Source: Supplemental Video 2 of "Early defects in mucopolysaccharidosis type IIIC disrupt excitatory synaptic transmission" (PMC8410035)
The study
The authors use the Hgsnat-Geo mouse model of this lysosomal storage disease, which lacks the lysosomal enzyme HGSNAT, and compare synapse structure, synaptic transmission and axonal transport between mutant and wild-type (WT) neurons, in culture and in the brain.

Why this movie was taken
It is one of a pair comparing the axonal trafficking of synaptic vesicle precursors in WT and mutant neurons. The text assigns Video 2 to WT neurons and Video 1 to mutant neurons; no label in the frames confirms the genotype. Primary hippocampal neurons from mouse embryos (E16) were transduced with a lentivirus encoding synapsin 1 fused to GFP (Syn1-GFP, green, marking synaptic vesicle precursors) at day 3 in vitro and imaged live at day 21 on an inverted spinning disk confocal microscope. Single green channel, one panel. One frame every 2 s for 10 min (301 frames). No clock or scale bar is printed.

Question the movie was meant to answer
Do Syn1-GFP vesicles move along the neuronal processes, and if so, in what manner, in which direction and how fast?

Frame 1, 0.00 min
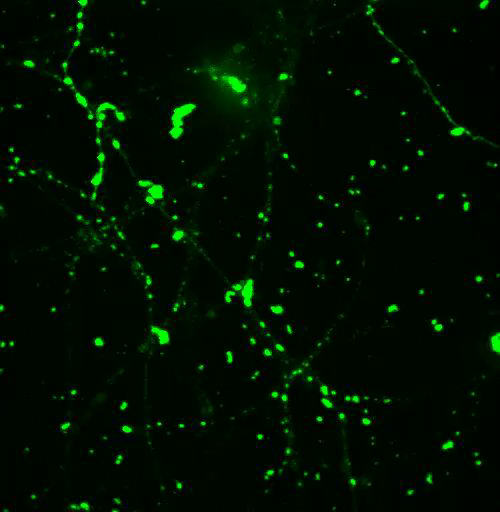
These three-week-old hippocampal neurons have built a mesh of thin axons, along which synaptic vesicle proteins are made in the soma, shipped outward and gathered at presynaptic boutons. Synapsin 1 is a soluble protein that coats the cytosolic face of synaptic vesicles and helps hold them in clusters, so Syn1-GFP marks boutons as well as moving packets, plus some free cytosolic protein. In other work, kinesin-3 (KIF1A) carries vesicle precursors along microtubules toward the axon tip, dynein brings material back, and mature axons also swap vesicles between neighbouring boutons. The movie asks how much of this traffic occurs here, and how fast and in which direction.

At the start, most Syn1-GFP sits in discrete accumulations. Several axons look like strings of beads, with bright varicosities joined by faint shafts, as expected for en passant boutons. Smaller, dimmer puncta lie between them and are the best candidates for mobile packets, though one frame cannot show motion. Many isolated puncta are probably boutons of axons too dim to see. The largest bodies are saturated and could be merged boutons, overexpressed protein or debris. A diffuse glow near the top may be an out-of-focus soma, but no axon's polarity is clear, so anterograde and retrograde cannot yet be assigned.

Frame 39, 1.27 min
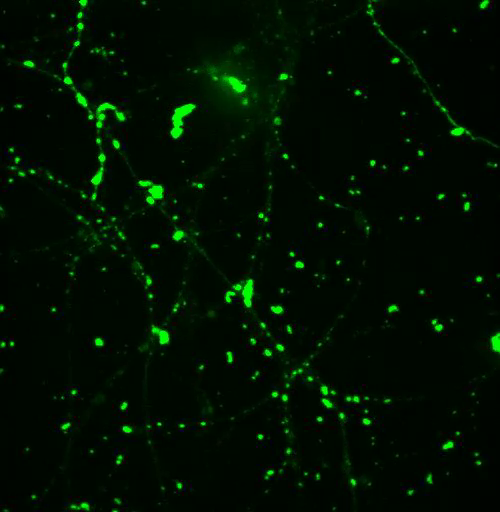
The synaptic vesicle pools mostly hold their places over this first 76 s: the large varicosities on the beaded axons, and nearly all isolated puncta, stay put with similar brightness. That fits established boutons, where vesicles are probably retained by synapsin-rich clusters and actin while single vesicles or Syn1-GFP molecules exchange too finely to see here.

One axon does pass material between neighbours. On the beaded axon that enters from the left edge, a Syn1-GFP packet leaves an outer bead at about 0.27 min and reaches the next bead toward the upper-left crossing by 0.33 min, a hop of about four punctum widths in roughly 4 s. The receiving bead looks doubled, then rounds up again, so the cargo probably joins that pool. In other hippocampal axons a shared vesicle pool is exchanged between terminals in this way (PMC2908741).

Faint shafts now join several puncta that looked isolated, notably along the lower row and between puncta right of centre. This supports the earlier idea that many are en passant boutons on dim axons, though image compression could reveal the shafts without new protein arriving. The left axon's soma end is unknown, so the hop cannot be called anterograde or retrograde.

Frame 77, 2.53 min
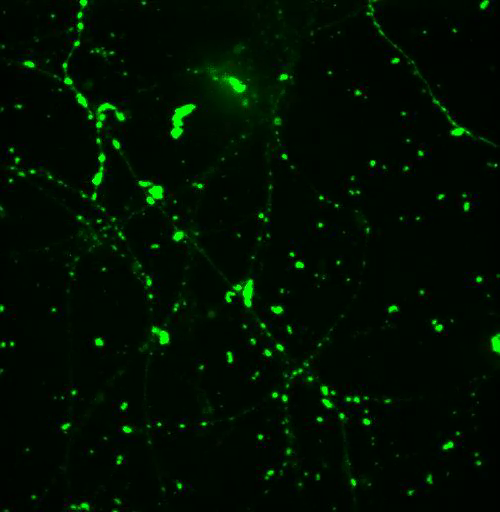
The neurons keep their large synaptic vesicle pools in place for another 76 s, but one small vesicle packet comes loose. The beaded axons, the bright clusters and most isolated puncta hold position and outline, with only a slight dimming that fits bleaching. Saturation would hide modest gains or losses in the brightest bodies.

On the curved axon right of centre, a punctum on the arm leading into the bend sat still until about 1.87 min. Between 1.87 and 2.07 min it darts toward the bend and back several times, up to about three punctum widths from its start and two within one 2 s step, then settles near its old place. A bouton beside it on the same axon stays fixed, so this is neither drift nor focus. The cargo has probably slipped its tether without being committed to one direction. In other hippocampal axons, recycled vesicles move in short bouts in either direction on actin, whereas microtubule-borne packets run mostly one way (PMC7578807). Nothing here reports which motor or filament is acting.

The fine beading of the upper-right axon is again slightly rearranged, though no single packet can be followed there. The shaft linking puncta right of centre has faded, so it is weak evidence for a continuous bouton-bearing axon.

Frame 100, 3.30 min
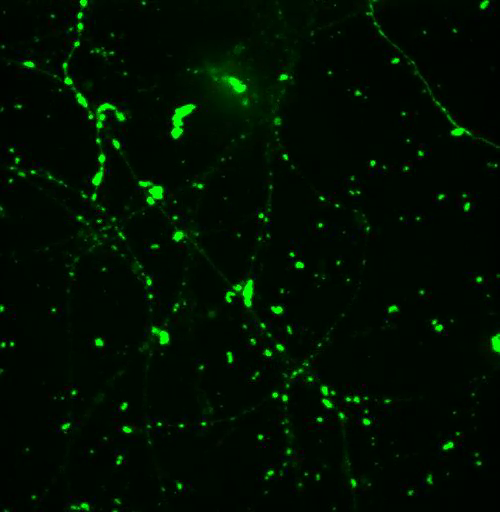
The neurons again keep their main synaptic vesicle pools where they were. Over these 46 s the large varicosities and most isolated puncta show no clear displacement, merging or splitting. After more than three minutes, this makes most of the bright Syn1-GFP a stationary population, probably vesicles held at boutons, although stalled cargo or aggregates would look the same.

The left beaded axon passes another packet along. From about 2.83 min, faint grains leave the bead that received cargo at 0.33 min and cross the gap; by about 3.10 min the next bead toward the upper-left crossing is briefly doubled. The cargo has moved about five punctum widths in 16 s, more slowly than the first hop but in the same direction. Whether it is the same vesicles cannot be told once they enter a bead. Handing cargo from bead to bead would let one bouton resupply another without a delivery from the soma.

The loose punctum on the curved axon right of centre is quiet, keeping within about one punctum width. On the upper-right axon, a few distinct beads above the large varicosity have given way to a more even, finely beaded line, which could be local exchange or flicker. No axon shows which end leads to a soma, so direction is known only relative to the crossing.

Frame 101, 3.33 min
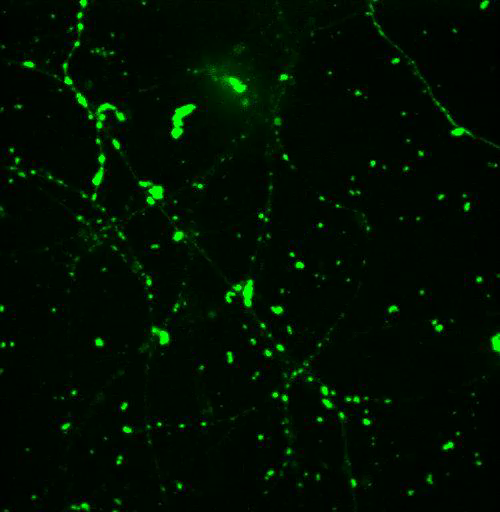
Over this single 2 s step the neurons do not visibly rearrange their synaptic vesicle material: the boutons, the beaded axons and even most dim puncta sit where they were, including the punctum on the curved axon that moved two minutes ago. A carrier moving at the 1 to 2 µm/s reported in other axons (PMC7578807, PMC7478246) would advance about 2 to 4 µm in this time, so it should appear as a short step along its axon. I can follow no such step here, although very dim packets could still be missed.

What does change is that thin shafts and weak puncta on many unrelated axons fade or turn grainy together, including the curved axon right of centre and the lower row. Simultaneous change in separate axons points to image compression, not cargo leaving. Fading shafts alone are therefore poor evidence for transport. The hops on the left axon and the darting punctum on the curved axon are stronger, because each is a discrete object followed through several successive images while its neighbours stay still.

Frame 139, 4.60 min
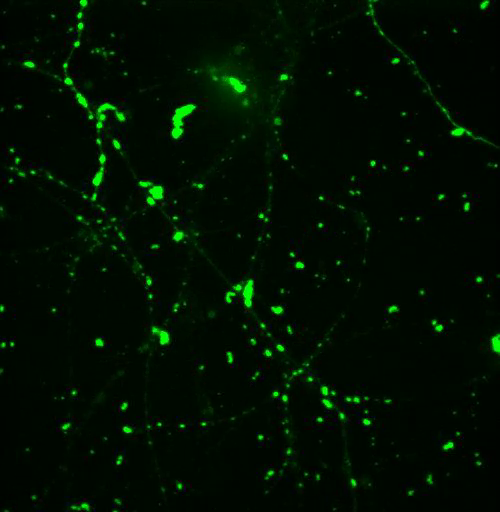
The neurons move several small synaptic vesicle packets in these 76 s, while the large varicosities and most isolated puncta stay anchored.

On the left beaded axon, a Syn1-GFP packet crosses the last gap before the upper-left crossing between 3.47 and 3.63 min, pauses once on the way and joins the end bead. This continues the same direction as the earlier hops, about four to five punctum widths in 10 s.

On the curved axon right of centre, a packet leaves the boutons beside the long central axon at 3.43 min and covers about five punctum widths in 4 s. It then stalls and wavers for nearly a minute before a second run, at 4.30 to 4.37 min, brings it close to the bouton before the bend. Run, stall, run is typical of motor-driven cargo in other axons. The loose punctum nearer the bend keeps swinging back and forth, with no sustained run.

On the upper-left axon, a small bead that had stood between two varicosities moves into the one farther from the crossing, from about 4.07 to 4.20 min. Traffic here therefore includes release, stalling and capture by existing pools.

Shafts that clear together, such as the diagonal axon at the centre, still suggest compression. No soma or axon tip shows which of these directions is anterograde.

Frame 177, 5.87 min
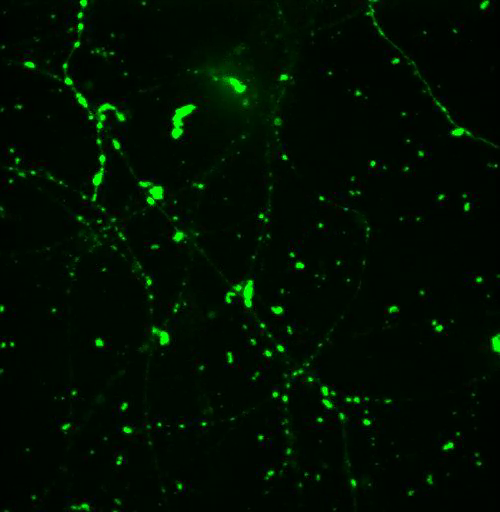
The neurons still hold their large synaptic vesicle pools in place nearly six minutes in, while small packets shuttle on the faint axons between them. The beaded axons, saturated clusters and most isolated puncta have not visibly moved or split.

On the curved axon right of centre, the loose punctum drifts toward the bend, swings back almost to the bouton behind it, then returns toward the bend, a range of three to four punctum widths. Around 5.43 to 5.63 min it looks like two puncta that later form one, so the packet may have briefly split, or a second packet may have joined it. Reversals without net progress suggest cargo that changes or loses its motors often, or one held on a loose tether.

Beyond the bend, a small packet leaves the bouton there between 5.67 and 5.70 min and appears beside the next punctum, which brightens over the following seconds. That is five to six punctum widths in one 2 s step, the fastest move so far, although the link rests on just two images.

On a faint strand below the soma-like glow, a punctum creeps about two widths between 5.23 and 5.50 min and stops. The bridge beyond the last varicosity of the upper-left axon has filled again, consistent with its earlier fluctuations.

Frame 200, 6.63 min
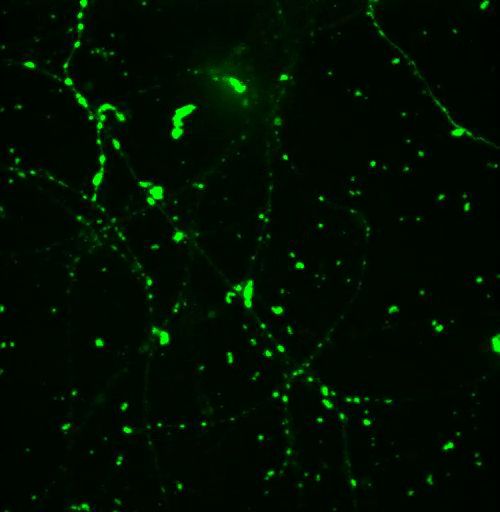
The neurons still retain nearly all of their synaptic vesicle material in fixed pools, and the curved axon right of centre again carries the clearest traffic. The large varicosities, the beads of the upper-left axon and the isolated puncta keep their positions and outlines through these 46 s, which extends the evidence for anchored boutons or stalled cargo.

Beyond the bend, a packet leaves the punctum that brightened at about 5.70 min and moves farther along the axon between 6.13 and 6.27 min. It covers about five punctum widths in 8 s and then merges with the next faint streak, which is now a distinct spot. The direction continues the previous jump, so this is probably the same cargo travelling in two stages with a rest of nearly half a minute at a bouton. Pausing at a bouton could leave part of a load there, though the movie cannot show that.

On the arm before the bend, the loose punctum works its way toward the bend in small back-and-forth steps, ending nearly two widths closer. The upper-right axon again looks smoother near its large varicosity, within its earlier fluctuations. Because axon polarity is unknown, the run beyond the bend can be timed but not called anterograde or retrograde.

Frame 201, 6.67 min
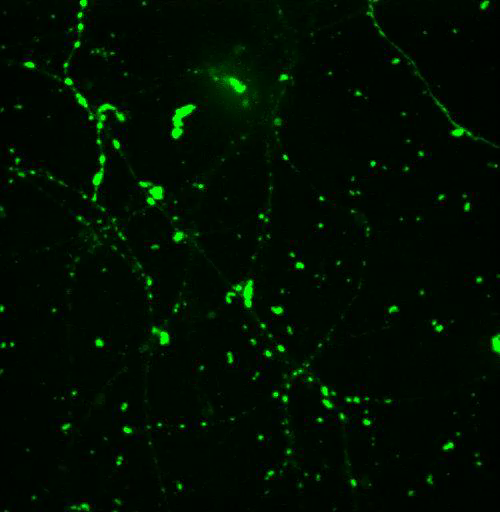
The neurons keep their synaptic vesicle pools fixed over this single 2 s step: the large varicosities, the beads of the upper-left axon and the isolated puncta stay in place. No Syn1-GFP packet makes the step of about 2 to 4 µm expected of a carrier moving at 1 to 2 µm/s, although a dim one could be missed.

The weak signal between boutons fades or turns grainy at once on separate axons, including the curved axon, the lower row and the faint shafts around the upper-left crossing. Motors and diffusion would not clear unrelated axons together in 2 s, and the same thing happened exactly 100 frames ago, so this is probably periodic video compression rather than cargo leaving.

On the curved axon, the loose punctum near the bend and the spot beyond it are both still where they were. Their persistence through an image refresh that wipes out the faint shafts supports reading them as real vesicle packets, and their lack of movement here says only that both are between moves.

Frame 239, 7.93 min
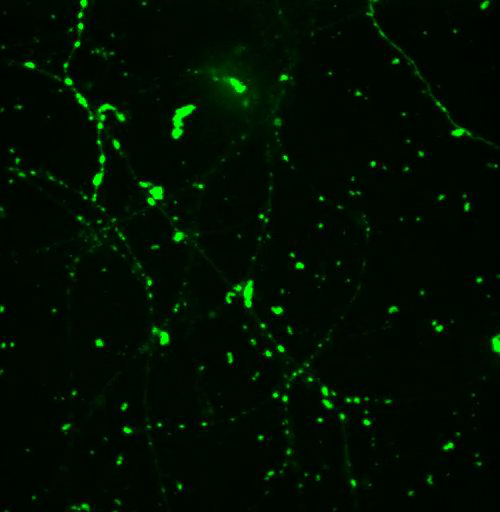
The neurons continue to hold their large synaptic vesicle pools in place, while on the curved axon a small packet turns back. Nearly eight minutes in, the large varicosities, the beads of the upper-left axon and most isolated puncta keep their places and outlines, so most of this Syn1-GFP is probably anchored at boutons or stalled.

Beyond the bend, signal leaves the spot that took up the packet at 6.27 min and travels the other way between 7.50 and 7.70 min. It passes the punctum where the outward cargo had rested, appears as a faint streak above it and joins the bouton at the bend. The trip is about eleven punctum widths in 12 s, so this axon carries cargo in both directions within two minutes. The returning material may be the same packet or another drawn from the spot, since a pool hides its contents. In other axons, reversal comes from a change between opposing motors or from bidirectional actin-based bouts; the movie does not show which.

On the arm before the bend, the loose punctum jumps away from the bend just after 6.67 min, wanders back and retreats again. Fine lines of puncta return on separate axons together, which fits the view that their loss at 6.67 min was compression.

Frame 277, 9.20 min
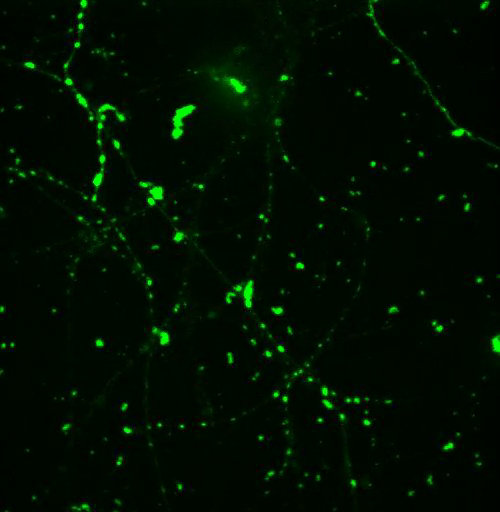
The neurons keep their synaptic vesicle pools anchored through another 76 s, and a second faint process now shows two-way traffic. The large varicosities, the beads of the upper-left axon and the saturated clusters neither move nor split, and their slow dimming fits bleaching.

On the thin process that descends from the bright lower-left cluster, a Syn1-GFP packet becomes visible near the lower row at about 8.63 min. It creeps toward the cluster, then covers four to five punctum widths in about 4 s, reaching its nearest point at 8.97 to 9.03 min. There it reverses and is moving back toward the lower row at the end of the interval. A fast run, a stop and a slower return show cargo that can change direction within seconds, as on the curved axon. Some of its steps are blurred, so its exact path before 8.97 min is less certain than the return.

On the curved axon, the loose punctum swings over nearly four widths, toward the bend and back twice, then stays on the bend side. A fine shaft now links its arm to puncta beside the long central axon, and the lower row joins the crossing as a faint arc. Both sharpen together, so compression probably revealed existing protein, which still supports boutons on dim axons.

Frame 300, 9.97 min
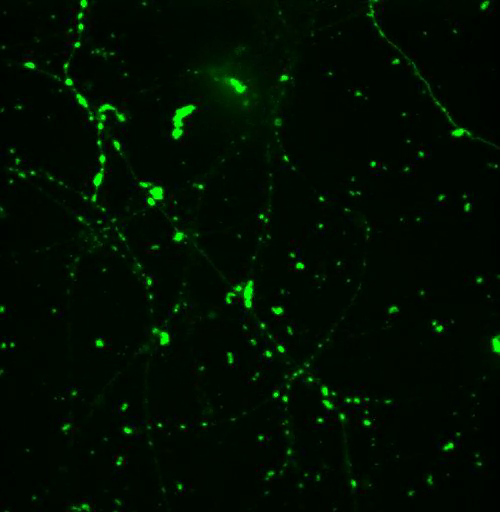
The neurons end this interval with their main synaptic vesicle pools where they began. Once a slow drift of about a third of a punctum width is removed, all but one of 191 measured puncta end the recording within half a width of their starting place. Ten minutes of fixed position fits vesicles held at established boutons, possibly with balanced exchange, but stalled or aggregated Syn1-GFP would look the same.

On the process below the bright lower-left cluster, the packet continues back toward the lower row until 9.43 min, rests for about 25 s and makes one more small step. The return took about six punctum widths in 26 s, slower than the approach. On the curved axon, the loose punctum, the one exception among those measured, has quietened and stays within about one width. Its earlier reversals never carried it beyond five to six widths, so it behaves like cargo confined to one stretch of axon rather than cargo in transit.

The typical punctum has lost about a third of its signal since the start, and bright ones less. A loss shared by the field is most simply bleaching, not release of vesicles. Transport is therefore present but carries few of the visible packets at any moment.

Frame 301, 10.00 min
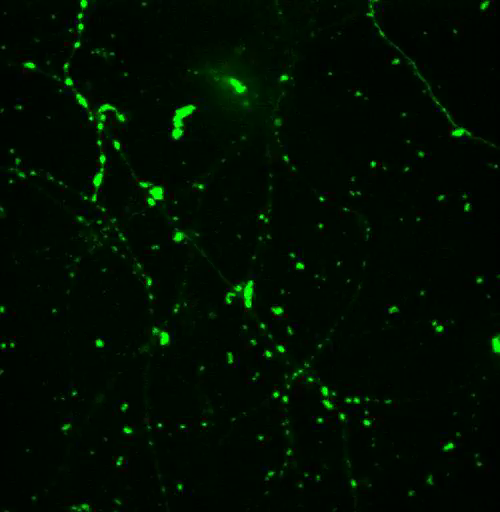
The neurons keep their synaptic vesicle pools fixed over this last 2 s step: the large varicosities, the beads of the upper-left axon and the saturated clusters stay in place, and no Syn1-GFP packet takes a visible step along an axon.

The weak signal between boutons again fades or turns grainy together on unrelated axons, including the curved axon, the lower row and the shafts around the upper-left crossing, while part of the shaft leading to the central cluster sharpens. The packet below the bright lower-left cluster is also lost in this grain. This is the third such change at exactly 100-frame spacing, which makes periodic video compression much more likely than cargo leaving.

Anchored vesicle pools remain the firm finding for most of the label. Alongside them, a few packets clearly moved during the ten minutes: hops between beads on the left axon, runs both ways beyond the bend of the curved axon, and an approach and return below the lower-left cluster. Their pace is known in punctum widths but not in micrometres, and no soma or tip says which way is outward.

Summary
In these neurons, Syn1-GFP marks synaptic vesicle clusters, moving packets and free synapsin. Most of it is held: after correcting a drift of about a third of a punctum width, all but one of 191 measured puncta end within half a width of their start. This fits established boutons, where synapsin-rich clusters probably retain vesicles, although stalled or aggregated cargo would look alike. All classes dim slowly, by about a third for the typical punctum, which fits bleaching.

A few packets move. On the left beaded axon they hop from bead to bead toward the upper-left crossing at 0.27, 2.83 and 3.47 min. On the curved axon, one runs, stalls and runs again from 3.43 to 4.37 min; another passes beyond the bend at 5.70 and 6.13 to 6.27 min, and signal returns at 7.50 to 7.70 min. A loose punctum on the same axon darts back and forth from 1.87 min. Below the bright lower-left cluster, a packet approaches the cluster and turns back between 8.63 and 9.43 min. Fading on unrelated axons at 3.33, 6.67 and 10.00 min, 100 frames apart, is compression.

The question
Yes, some Syn1-GFP packets move along the processes, though most visible structures do not. Manner: short runs separated by pauses, merging with existing boutons, or back-and-forth wandering within five to six punctum widths. Direction: both ways on the curved axon and on the process below the lower-left cluster, one way on the left axon; no soma or tip sets polarity, so anterograde and retrograde stay unassigned. Speed: runs cover roughly one punctum width per second, with one apparent jump of five to six widths in 2 s. There is no scale; if a punctum is 0.5 to 1 µm across, a guess, typical runs are about 0.5 to 1 µm/s. In other axons, recycled vesicles move in short bouts at a median of 0.96 µm/s (PMC7578807), and younger axons carry precursors outward at about 2 µm/s (PMC7478246). Carriers that fast and dim could be missed at 2 s per frame. Only the processes visible enough to trace were followed, so this is not a count of all traffic.

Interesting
1. The loose punctum on the curved axon is still for nearly two minutes, then wanders for most of the next seven with no net run. This resembles the two-way, actin-dependent movement of recycled vesicles in other hippocampal axons, unlike microtubule-borne packets, which run mostly one way (PMC7578807). The movement is certain; the mechanism is a guess. Test with latrunculin and nocodazole, and a recycling label such as a synaptotagmin antibody.

2. The left axon hands Syn1-GFP from bead to bead in the same direction three times. Neighbouring boutons may be sharing vesicles, as in the superpool of other hippocampal neurons (PMC2908741), or one precursor may be stopping at each. Confidence in the hops is high, and low that they are one cargo. Test by photoactivating a single bead.

3. The fine beading of the upper-right axon changes throughout the movie without lasting smoothing. Unresolved packets or free synapsin may be exchanging there; synapsin is known to disperse into shafts during strong stimulation and recluster (PMC4705275). Confidence is low, because compression alters weak beads. Test with uncompressed faster imaging, tetrodotoxin and a second, integral vesicle marker.

